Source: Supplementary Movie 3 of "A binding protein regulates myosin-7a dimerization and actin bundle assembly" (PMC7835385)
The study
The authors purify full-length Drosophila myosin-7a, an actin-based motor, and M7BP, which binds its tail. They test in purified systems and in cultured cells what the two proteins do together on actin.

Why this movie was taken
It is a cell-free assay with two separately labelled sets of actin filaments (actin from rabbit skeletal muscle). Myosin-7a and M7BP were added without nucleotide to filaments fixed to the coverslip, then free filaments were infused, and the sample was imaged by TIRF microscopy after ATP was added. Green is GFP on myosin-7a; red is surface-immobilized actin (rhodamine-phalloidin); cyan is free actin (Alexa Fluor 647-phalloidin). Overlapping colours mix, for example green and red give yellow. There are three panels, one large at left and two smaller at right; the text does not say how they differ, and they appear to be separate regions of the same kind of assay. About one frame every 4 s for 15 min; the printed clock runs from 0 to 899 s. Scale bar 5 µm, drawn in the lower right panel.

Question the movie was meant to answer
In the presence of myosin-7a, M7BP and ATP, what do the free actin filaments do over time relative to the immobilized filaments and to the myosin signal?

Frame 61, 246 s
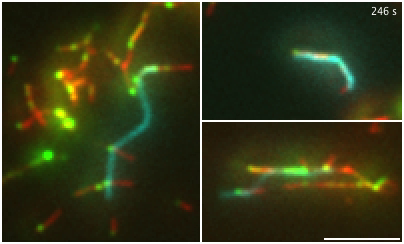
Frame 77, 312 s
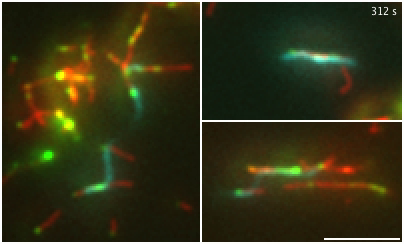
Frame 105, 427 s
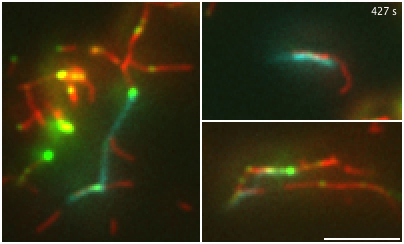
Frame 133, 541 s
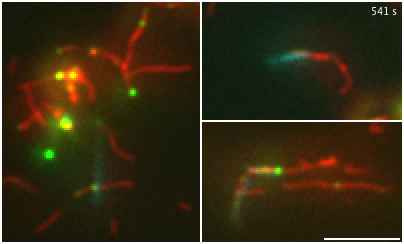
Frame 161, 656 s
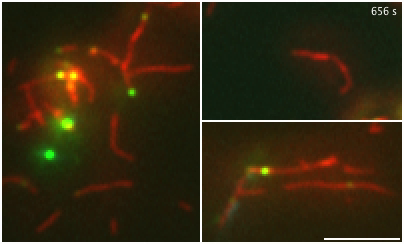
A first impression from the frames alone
Myosin gathers into a compact focus at the trailing tip of sliding free actin. Seen: a broad GFP patch along the overlap narrows to one bright focus at the rear tip of the free actin and moves with it for minutes. Inference: if heads walk on the free filament and stop at its barbed end, the trailing tip would be barbed and the pair antiparallel. In an antiparallel overlap, heads on either filament push the same way, so both orientations would add to sliding. The alternative is motors on the fixed track that bunch behind the cargo.

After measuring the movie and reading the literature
Sliding actin filament overtakes its slower myosin cluster
In one movie panel, a loose actin filament slides along a fixed one about twice as fast as the bright myosin cluster between them, so its rear end catches the cluster, travels with it for about two minutes and then leaves it behind; why this happens was not tested.

Polarity, the test that the reader's interpretation needs most, cannot be done on this movie: no filament end is marked, and no parallel pair is known. What follows is therefore one well-measured event and a comparison of explanations.

In this assay myosin-7a and M7BP link a free actin filament to one fixed on glass, and ATP sets them moving. The first reader saw myosin gather at the rear tip of the free filament and ride with it. Narrowing is real: the patch goes from about 2.1 to 0.56 µm between frames 61 and 161. Gathering is not shown: the focus signal stays flat while the rest of the track loses GFP (some pixels saturate). Riding with the tip is true only for part of the time. The tip starts 2.1 µm behind at frame 61, catches up because it moves at 12.5 nm/s against 5.5 for the focus, travels with it from about frame 115 to 150, then passes. The focus stays on the fixed track. Internal actin texture moves the same way, so this is sliding, at least before frame 75.

This happened in 1 of 3 panels. In the left panel another tip met a focus at the end of a fixed branch and left it behind without dragging it. In all 3 panels the free filament is faster than a GFP spot on the same track, with ratios 2.3, 4.5 and 1.7, but only the first was measured in the overlap at the same time.

Motors with heads on both filaments of an antiparallel pair would move at half the filament's speed, and the ratio is near 2 in three of four time windows. The focus also speeds up when the tip arrives. Against this, the ratio reaches 3.7 before contact, a lone spot reached 16.8 nm/s and the focus itself 15.6 nm/s with no free filament present, and the free filament's bridge is lost from view at about the time of contact. A slow, crowded cluster overtaken by a filament that faster motors drive is nearly as likely; Movie 1 has such clusters without free actin. I put the two at about 45% and 40%.

Fig 4E pictures the event and the text notes relative movement of filaments; the passages I read do not mention the focus, speeds or polarity. Two-track walking and end-associated motors are known for microtubules. What is new is small: the timing of one meeting and passing.

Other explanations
1. Slow, crowded cluster on the fixed track, swept past by a filament driven by other, faster motors, with no walking on the free filament (about 40%). FOR: compact slow or static clusters without free actin in Movie 1; the focus stays on the red track for about 40 frames after the free filament has gone; lone motors range from slow to 16.8 nm/s; the static focus in the left panel. AGAINST: focus speed changes when the tip arrives; the ratio is near 2 in 3 of 4 windows.
2. Heads on free actin, M7BP tails on fixed actin, dragging (about 10%, may coexist). FOR: the paper infers tail tethering. AGAINST: motors should stay nearly fixed to the track, but the focus moves 5.5 nm/s.
3. Tip recession by severing, peeling or depolymerisation (about 3%). FOR: the tip jumps at frames 79-85 (probably the rear stretch leaving the measured band) and texture after frame 60 is inconclusive. AGAINST: texture moves with the tip before then; actin is phalloidin-stabilised.
4. Display artefact (about 2%): saturation affects intensities, not the crossing of tip and focus; drift is below 0.3 px.

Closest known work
Nearest: PMC6200392 (opened in passages), PRC1-Kif4A: sliding antiparallel microtubules with motors gathering at plus ends, followed by slowing and stalling. Same: sliding plus an end-associated motor focus. Different: microtubules, a motor-crosslinker pair, true accumulation, and tags that stop the sliding, whereas here the focus does not grow and the tip passes it.
PMC1716758 (opened in passages): review of kinesin-5 Eg5 moving to the plus ends of both microtubules it links; same two-track idea, different motor and filament.
PMC11433389 (opened in passages): fission yeast Myo51 binds actin by motor and tail; may crosslink or transport actin; no speed comparison seen.
PMC7835385 (source, opened in passages): pictures this event.
PMC7015671 and PMC3545444: search abstracts only.
Left as new: only the measured timing (tip about twice as fast as the myosin patch, meeting, travelling together, passing) in one myosin-7a-M7BP overlap. My ten searches returned no report of this; the searches cover titles and abstracts of open papers only.

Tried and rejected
Active accumulation at the tip: not supported (focus GFP flat). Focus fixed to the tip throughout frames 61-161: rejected by kymographs. Tip shrinkage: disfavoured by actin texture before frame 75. Not used: half-maximum right edge of total green in early frames (cyan adds to green); focus speed of frames 5-30, where the fit gives +11.6 nm/s because the peak tracker jumps within the broad patch; texture correlations after frame 60; backward tracking of the left spot (unstable). Lower-track lone spots: 26 segments, median 3.6 nm/s, IQR -0.2 to 8.4, but several jump between spots, so this is only a rough range. One longer lone-spot track gives 7.2, 5.3 and 16.8 nm/s in successive parts. Movies 4 and 5 are cells and were not opened.

